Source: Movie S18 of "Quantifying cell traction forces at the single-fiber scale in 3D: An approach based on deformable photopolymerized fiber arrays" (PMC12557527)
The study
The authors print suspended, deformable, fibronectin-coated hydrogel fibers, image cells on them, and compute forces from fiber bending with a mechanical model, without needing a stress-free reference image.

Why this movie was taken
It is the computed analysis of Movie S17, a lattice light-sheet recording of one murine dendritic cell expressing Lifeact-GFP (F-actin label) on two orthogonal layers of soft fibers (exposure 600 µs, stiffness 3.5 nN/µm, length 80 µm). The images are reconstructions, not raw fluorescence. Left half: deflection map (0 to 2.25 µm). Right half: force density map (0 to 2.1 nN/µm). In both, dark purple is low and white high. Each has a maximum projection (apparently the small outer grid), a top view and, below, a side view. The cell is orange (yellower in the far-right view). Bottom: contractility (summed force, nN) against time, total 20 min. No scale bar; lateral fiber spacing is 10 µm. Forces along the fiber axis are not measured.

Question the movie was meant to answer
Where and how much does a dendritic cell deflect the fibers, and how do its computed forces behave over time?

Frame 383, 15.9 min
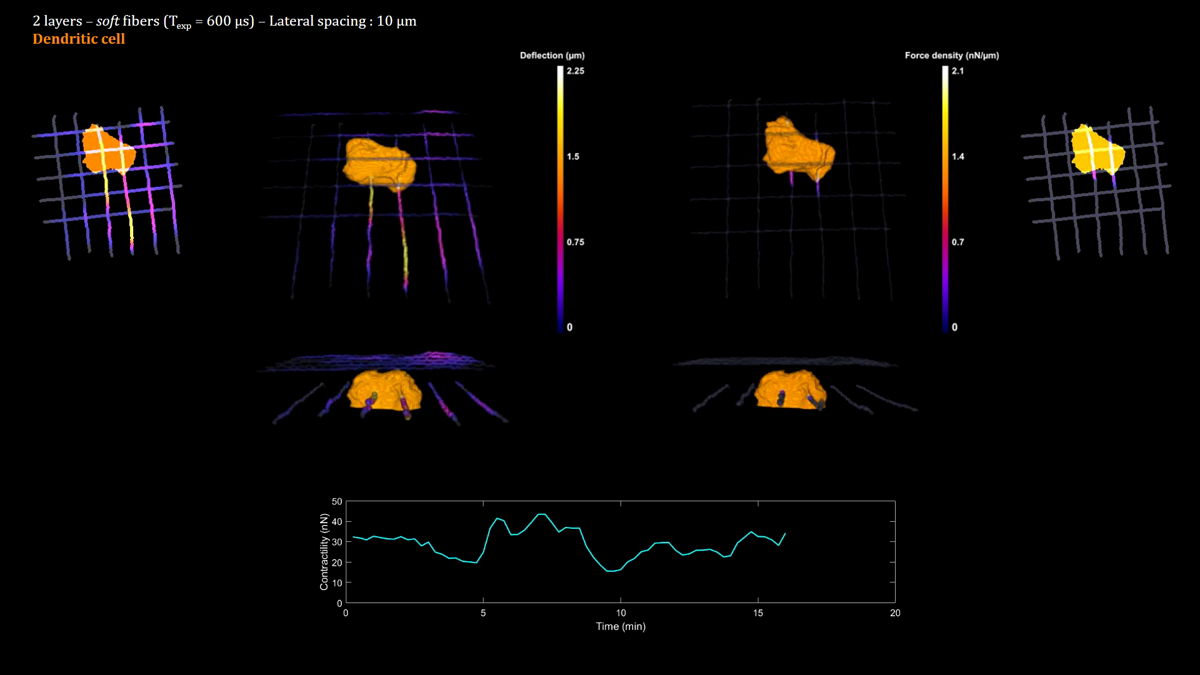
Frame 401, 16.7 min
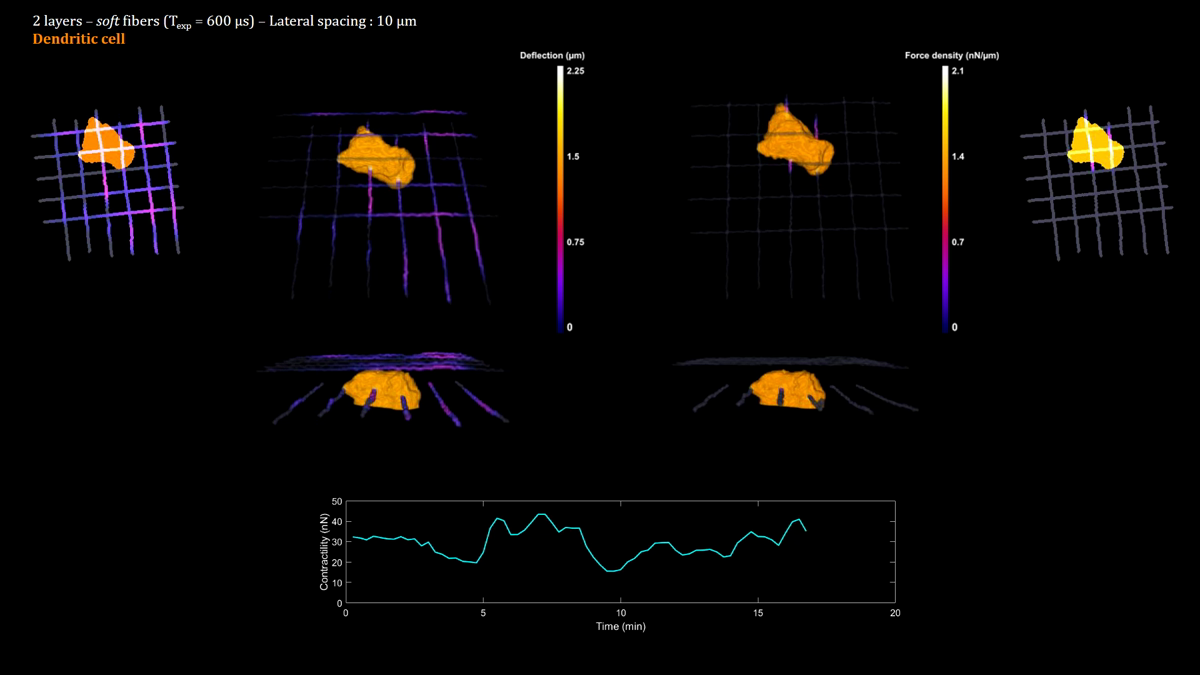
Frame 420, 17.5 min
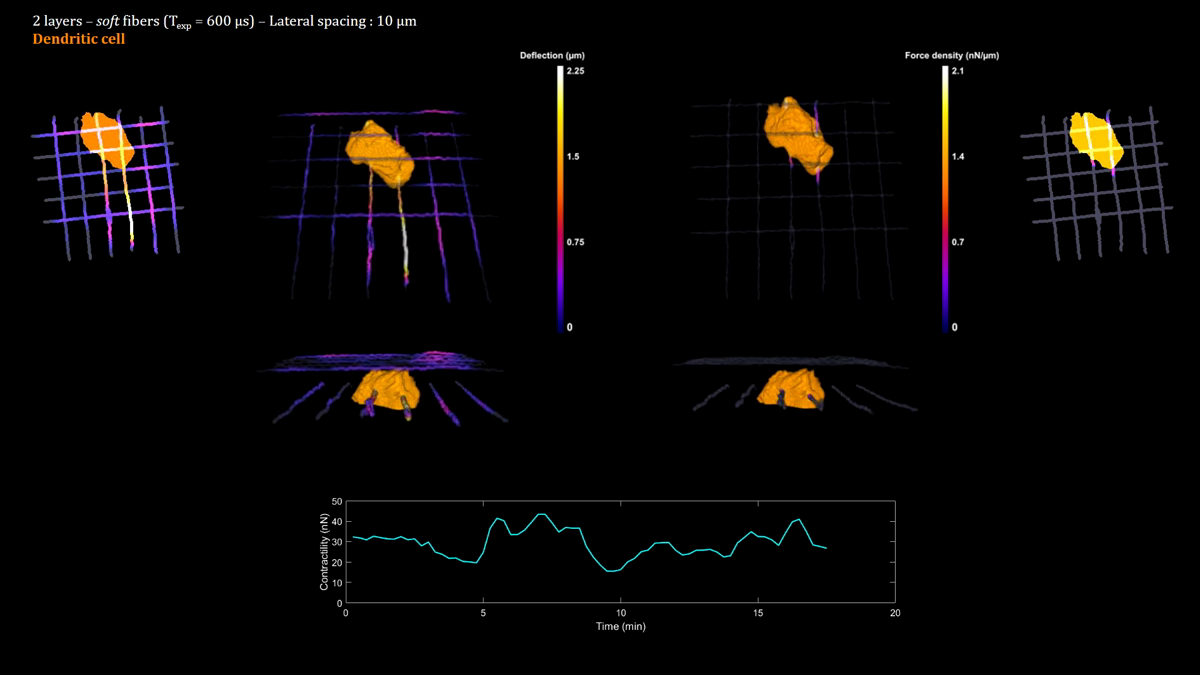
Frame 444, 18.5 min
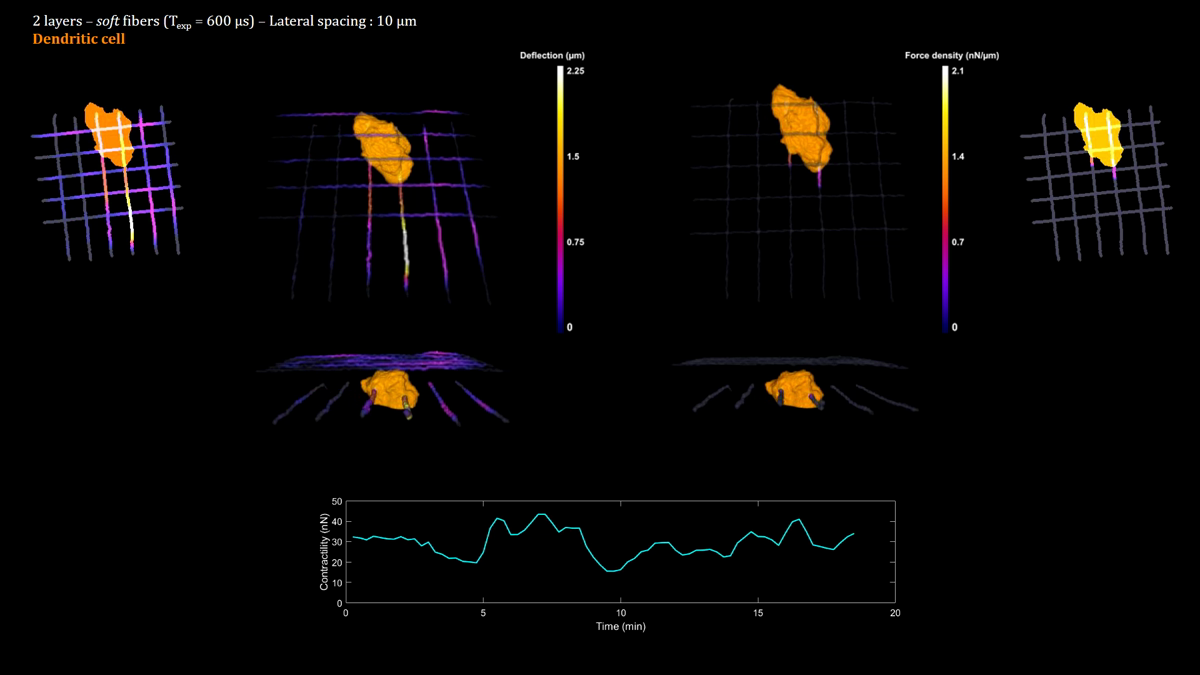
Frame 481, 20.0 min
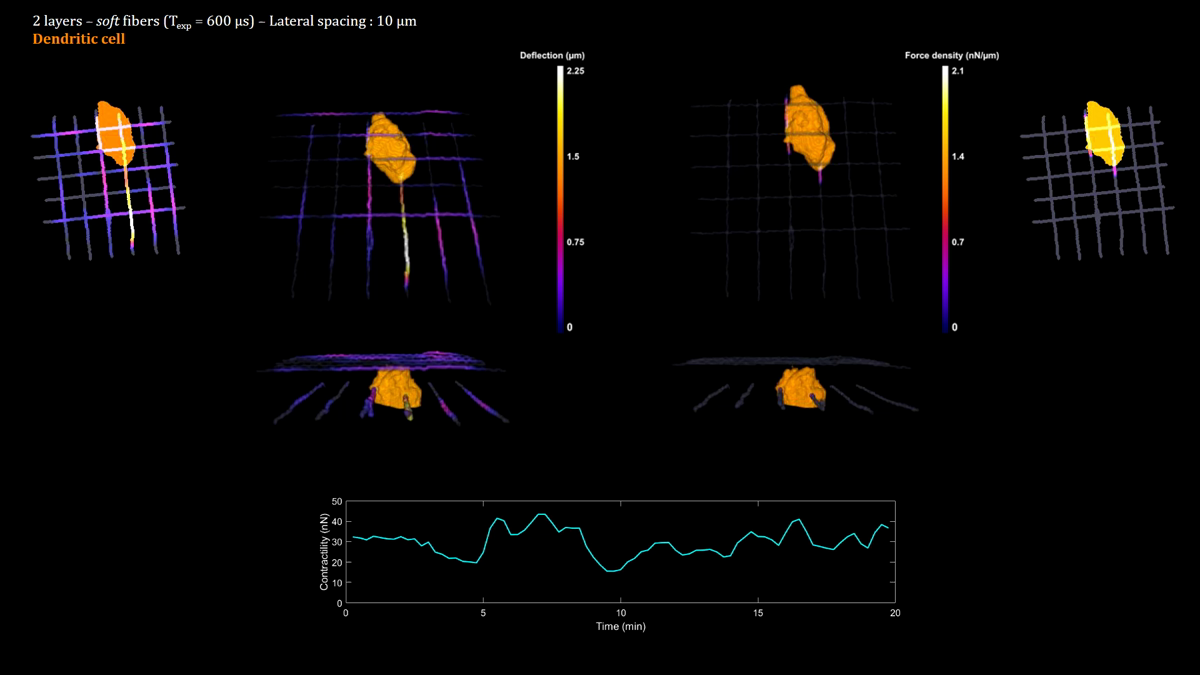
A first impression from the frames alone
The two-fiber end state is a built-in force-balance test, and the deflection map looks unbalanced. Established mechanics: a slow, suspended cell must have nearly zero net force, so if it touches only two parallel fibers their summed sideways forces should be equal and opposite. Frames: by about 17 min the cell lies below the upper layer and only two fibers clearly enter its base, yet the central fiber often reads near maximal while its neighbour reads much lower (for example 17.7, 18.2, 20.0 min). Inference: either the deflection reference is biased, a hidden contact carries load, or the force calculation does not depend on this far deflection. This gives an absolute accuracy check needing no stress-free reference.

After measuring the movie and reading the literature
Uneven fiber colours are probably a measuring error
In one dendritic cell movie, one of the two fibers holding the cell looks far more bent than the other, but the excess lies far from the cell and switches on and off within 15 seconds while the fiber barely moves sideways, so it is most likely a measuring error rather than an unbalanced pull.

First, what is missing: the signed forces that would settle this are not in the movie, and depth could not be measured. The claim below covers one fiber of one cell.

A cell hanging quietly between two parallel fibers should pull them with opposite sideways forces. The first reader saw one fiber nearly maximally bent and its neighbour hardly bent, and suspected bias.

The imbalance is really displayed. In the far half the central fiber reads about 2 µm or more in 12 of the last 14 time points, the neighbour 0.1-0.5 µm in all 14. The two-fiber premise looks fair: late force views show colour on two lower fibers and a gap below the upper layer. But the cell approaches the scaffold wall, so a hidden contact is possible.

The excess does not behave like a pull by the cell. A taut fiber should slope straight from cell to anchor. The central fiber reads higher away from the cell, then collapses at its end. It jumps by more than 1 µm in 27 of 79 steps, against 0-3 for each other fiber, while its far part moves sideways a median 0.02 µm. The paper redraws the reference line each time between the two ends of the segmented fiber, and high readings go with a different detected end (rho 0.63). Yet 18 of 79 points do not fit that pattern. An unstable end is therefore my preferred cause, about 65%, and it is inferred.

The free segments offer a weaker, end-independent check. They tilt in opposite directions in 14 of 14 late points, giving about -1.5 and +1.3 nN with an inferred tension, sum -0.2±0.45 nN. This is compatible with balance but does not prove it. A built-in tilt would look similar, steps do not correlate, late control pairs reach 0.44, and the proxy runs against the authors' contractility (-0.56 late). Contractility does not follow the jumps either, though it looks smoothed, so the forces may be little affected.

Other movies are mixed. S9 shows a matching two-fiber pinch in two of three frames read (3.2/3.1, 2.3/2.2 µm); S14 is equal in one of three. S9 also has fibers coloured without contact.

The proposed test is not new. Supplementary Note 3 says traction should sum to zero, and shows near-zero sideways residual for one HUVEC on one layer. Neither this dendritic cell's residual nor the flicker was found in the figures and passages read. This is a caution about reading one deflection map by colour, not a biological finding.

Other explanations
A. Real unbalanced load or hidden contact, about 10% as the main cause. For: the cell extends past the segmented fiber ends, near the scaffold wall; z motion is unmeasured; the in-plane proxy does not track contractility. Against: deflection from a load inside the cell should not peak far from it or switch on and off in 15 s with no in-plane movement. Small hidden or axial loads are not excluded.
B. Unsigned total deflection is not a force-balance quantity. Correct and contributory: the map merges two unsigned components, and deflection per force depends on position along the fiber (Fig. 3; Note 5). It cannot explain the flicker.
C. Permanent print bow or debris on the central fiber, about 20% as a contributor. For: steady in-plane far deviation ~0.7 µm; it would also give a constant tilt and so weakens the balance estimate. Against: does not switch.
D. Segmentation error elsewhere than the end (branch, loop), about 15%. For: 18 of 79 end mismatches; a loop-like fiber in S9. Not tested.
E. Force calculation insensitive to far deflection. Agrees with the absent link in a check and with forces confined to the cell-fiber intersection; smoothing could hide an effect, and a constant bias is not tested.

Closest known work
Nearest, opened: PMC12557527 (source), Supplementary Note 3. Same: net-force-zero check and one-layer near-zero residual. Differs: one HUVEC, not the dendritic cell, and used for missing axial force rather than reference error. Left as new: only the flickering far deflection on one fiber of S18, a technical point. PMC5809563 (opened, passages): cells bridging two parallel suspended fibers; no residual check in those passages. PMC5056408 (opened, word search, no match): reference-free traction microscopy of another design. Not opened, search openings only: PMC5325618 (factors biasing traction forces), PMC6345967 and PMC12251289 (regularization and measurement error).

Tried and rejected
Drift: untouched fibers 0 and 5 show no jumps. Repeated frames: one sample per time point. Overlay colours: corrected, cell-covered pixels ignored. Real far movement: rejected in-plane only. Upper layer still loaded: no coloured horizontal fiber seen in late force views and upper-fiber colours away from the cell hardly change; by eye, not a force measurement. Third lower fiber: pulled around 15 min, near zero after about 17 min except isolated points.
Went against my reading: no step-to-step coupling of the two fibers (rho 0.06); late control pairs up to |0.44|; pinch proxy anticorrelated with contractility (-0.22, late -0.56); 18 of 79 end mismatches; S14 unequal in 2 of 3 frames. First contractility reading failed on axis detection, redone in a check. The requested signed solver forces and near-cell-curvature repeat could not be run.

